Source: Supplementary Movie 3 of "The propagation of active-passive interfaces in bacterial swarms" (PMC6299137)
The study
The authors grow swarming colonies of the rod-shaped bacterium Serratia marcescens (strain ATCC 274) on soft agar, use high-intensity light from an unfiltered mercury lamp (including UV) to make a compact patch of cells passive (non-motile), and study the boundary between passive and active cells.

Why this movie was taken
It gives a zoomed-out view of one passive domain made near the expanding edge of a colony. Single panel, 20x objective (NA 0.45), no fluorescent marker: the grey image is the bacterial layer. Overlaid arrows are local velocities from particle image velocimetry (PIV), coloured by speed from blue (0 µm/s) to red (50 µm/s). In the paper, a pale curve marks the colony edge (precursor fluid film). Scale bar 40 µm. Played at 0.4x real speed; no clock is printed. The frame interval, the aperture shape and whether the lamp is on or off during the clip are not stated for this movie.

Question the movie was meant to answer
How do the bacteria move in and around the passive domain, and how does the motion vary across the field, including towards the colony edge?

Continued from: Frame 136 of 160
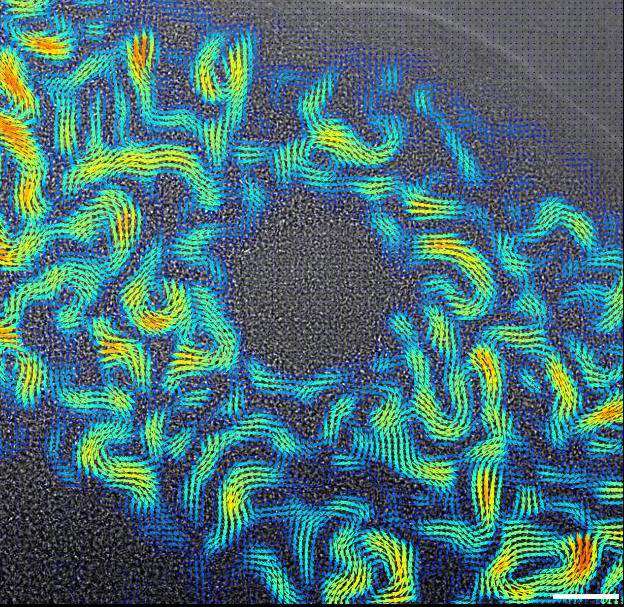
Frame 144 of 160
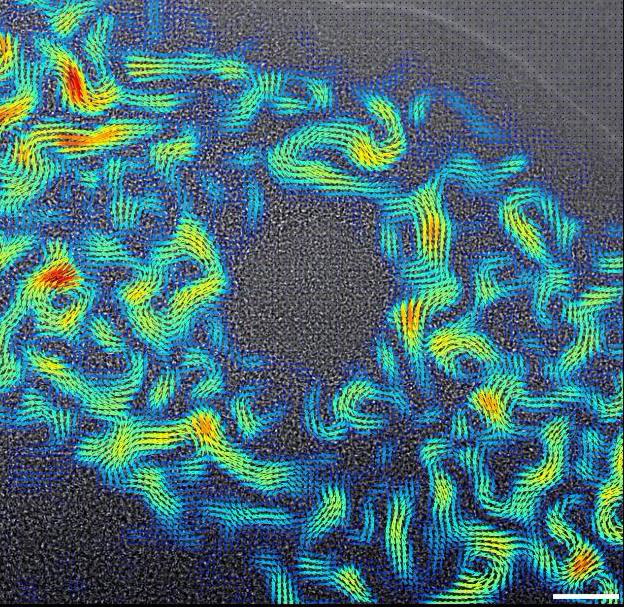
The active cells wrapped a long current around part of the passive domain. On the edge-facing margin, rods skirting the barrier joined a hook farther out into an S-shaped stream within about four frames, and it lasted to the end. On the adjoining flank, a folded stream closed briefly into an eye-shaped whirl, then opened into a winding stream that linked with the margin current. Cells sliding along the packed mass probably recruit neighbours this way, although the linked path need not be one continuous cell transport.

Farther round, the 100 µm lane broke up. A hairpin beside it stretched and separated into arms; one arm sped up to nearly 40 µm/s about 17 µm from the margin, although flow within 10 µm stayed slow, so any impairment of neighbours is confined to a narrow fringe. The lane's fastest swimming moved from its far end to its middle, while the far part bent into a U with a neighbouring stream, again consistent with bending instability.

On the interior side, a tight whirl peaked early, then opened into a bent stream touching the margin. The passive mass shows no flow or clear erosion.

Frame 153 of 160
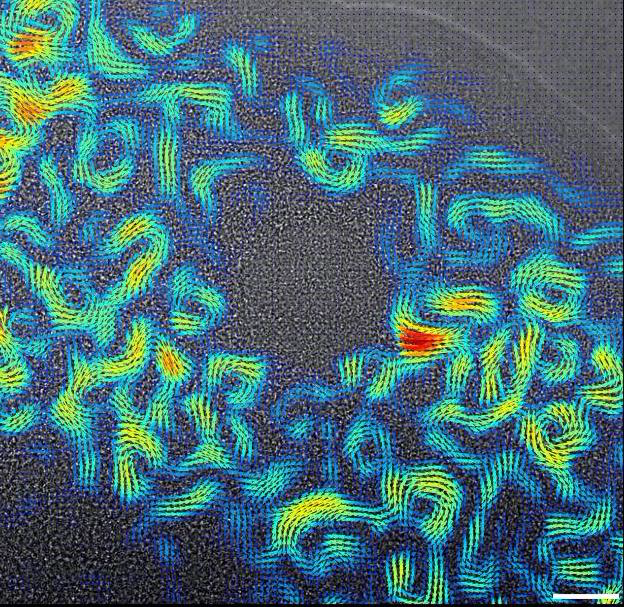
The rods beside the passive domain have folded into a hairpin with its bend against the barrier. A margin stream and a neighbouring curl joined within a frame or two into a C-shaped bend, and within about five its inward side grew into a burst near 45 µm/s that has persisted. The two arms probably carry opposing flow, so cells may approach along one, turn beside the packed mass and leave along the other. The fastest cells were about 20–30 µm from the margin; peak flow was about 30 µm/s at 5–10 µm and lower still at the margin itself. Turning cells therefore slow close to the barrier, though strong flow reaches to within 20 µm of it.

The current wrapped around the edge-facing side broke apart in about three frames; its inner part curled into a compact whirl, then a hook at the margin. On another flank, a bent stream closed into a loop about 65 µm long, which opened within four frames.

Farther out, an arch held for about six frames and a U-shaped stream closed into a 40 µm whirl, so lasting folds don't require the barrier. The passive mass shows no flow or clear erosion.

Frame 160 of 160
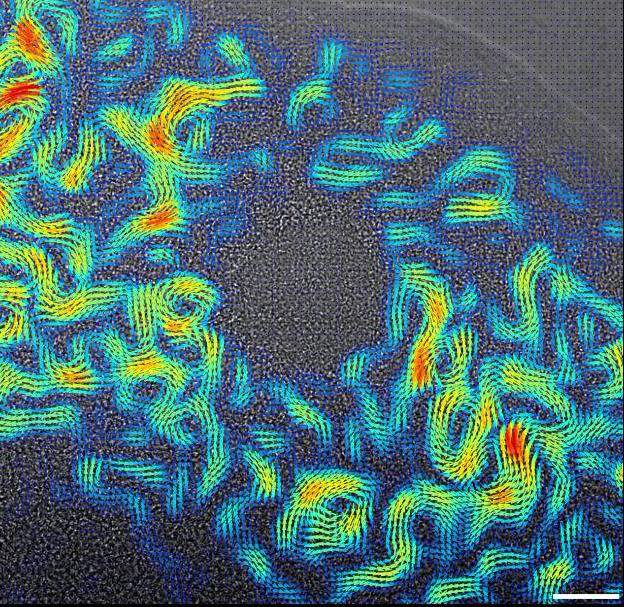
The hairpin beside the passive domain came apart, and the rods there realigned along the barrier. The burst at its bend faded within about two frames; streams there turned roughly ninety degrees, and by the end one ran past the margin at about 40 µm/s, 30–35 µm out. Farther out, two whirls opened as cells built a U-shaped fold and, beside it, a jet that neared the top of the speed scale over the last frames. Well to the interior of the domain, the long-lived arch broke into a burst that curled into a 55 µm whirl, while another whirl closed at the opposite margin. Toward the colony edge, the margin hook loosened into slow parallel lanes.

Over the whole clip, active cells cycle between alignment and bending with or without the barrier, slower on average toward the colony edge. Beside the barrier, streams tend to run along it within about 15 µm. The passive core ends as it began, with the same fine texture more than 6 µm inside its margin, so its rods never changed places. Only the outer 2–4 µm was reworked, without clear shrinkage. The movie cannot show whether its cells are dead or reversibly paralysed.

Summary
Swarming *Serratia* rods push themselves with flagella, and crowding and shared fluid flow align them into jets and whirls much larger than a cell. Light-disabled cells form a passive domain about 90–100 µm across that was in place at frame 1. Its rods kept their places to frame 160, apart from an outer rim of 2–4 µm that was reworked. No clock or frame interval is given, so times are in frames.

Around it, active cells kept cycling between alignment and folding. Most jets and whirls, about 30–65 µm across, lasted roughly 3–6 frames, some longer; the speed pattern as a whole loses its memory in about 5 frames. Jets fed whirls (frames 53–60) and whirls fed jets (frames 10–18), as expected if alignment is unstable to bending. Streams skirted the margin (frames 41, 120) or turned back there (frames 89, 153), but none crossed it. A large margin whirl (frame 50) soon opened, and similar whirls formed far from the domain, so I dropped my suggestion that the barrier steadies vortices. Near the colony edge cells were slower yet still formed whirls (frame 129).

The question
The movie answers this clearly at the level of local flow and partly for mechanism. Average speed is essentially zero inside the domain, about 6 µm/s in the first 5 µm outside it and 12 µm/s at 10–15 µm, then levels off near 17 µm/s at 30–40 µm, with bursts of 45 µm/s or more on the flanks and interior-facing side. Within about 15 µm of the margin, flow tends to run along it; farther out it has no preferred direction relative to it. Toward the colony edge the average falls to about 11 µm/s by 100–120 µm from the domain's centre, with loops occasionally near 40 µm/s (frame 104), and to almost nothing by about 160 µm, before the precursor film. A second quiet zone persists on the interior side, roughly 200 µm from the domain's centre. The authors describe weak collective motility at the outermost edge and far inside the colony. The movie does not establish why, or whether the passive cells are dead or paralysed. It also says little about later erosion. In the study's dissolution movie a domain of similar size shrinks markedly between clips about 15 s apart, but this clip may be too short to show that, or the lamp may still be on.

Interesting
First, the barrier's influence is short-ranged. Cells near the margin usually swim slowly, and the fast folds at frames 112 and 153 peaked 20 µm or more out, but a burst at frame 95 exceeded 40 µm/s within 10 µm. Some neighbours are therefore fully motile, so drag from the immobile layer is probably as important as damage. I am fairly confident of the profile, less of the cause; PIV averaging blurs the margin. Single-cell tracking with a viability stain would test it.

Second, bending does not cost speed, but it does not add any either. Bends and U-turns sometimes held top speed for several frames (frames 79, 112, 153), which suggested that cells pool thrust at turns. Over the whole clip, however, speed and streamline curvature are uncorrelated, and the very fastest flow is slightly straighter than average. Tracking sparse labelled cells through a turn would show whether the same cells stay in it.

Third, the two quiet regions differ. The passive domain is frozen, whereas in the interior zone the cell texture is largely replaced within about five frames without coherent streams. Cells there probably still move, but slowly or out of step; multilayering or poor PIV contrast could add to the quiet appearance. Confidence in the cause is low. Imaging the region before illumination and tracking labelled cells would distinguish these.

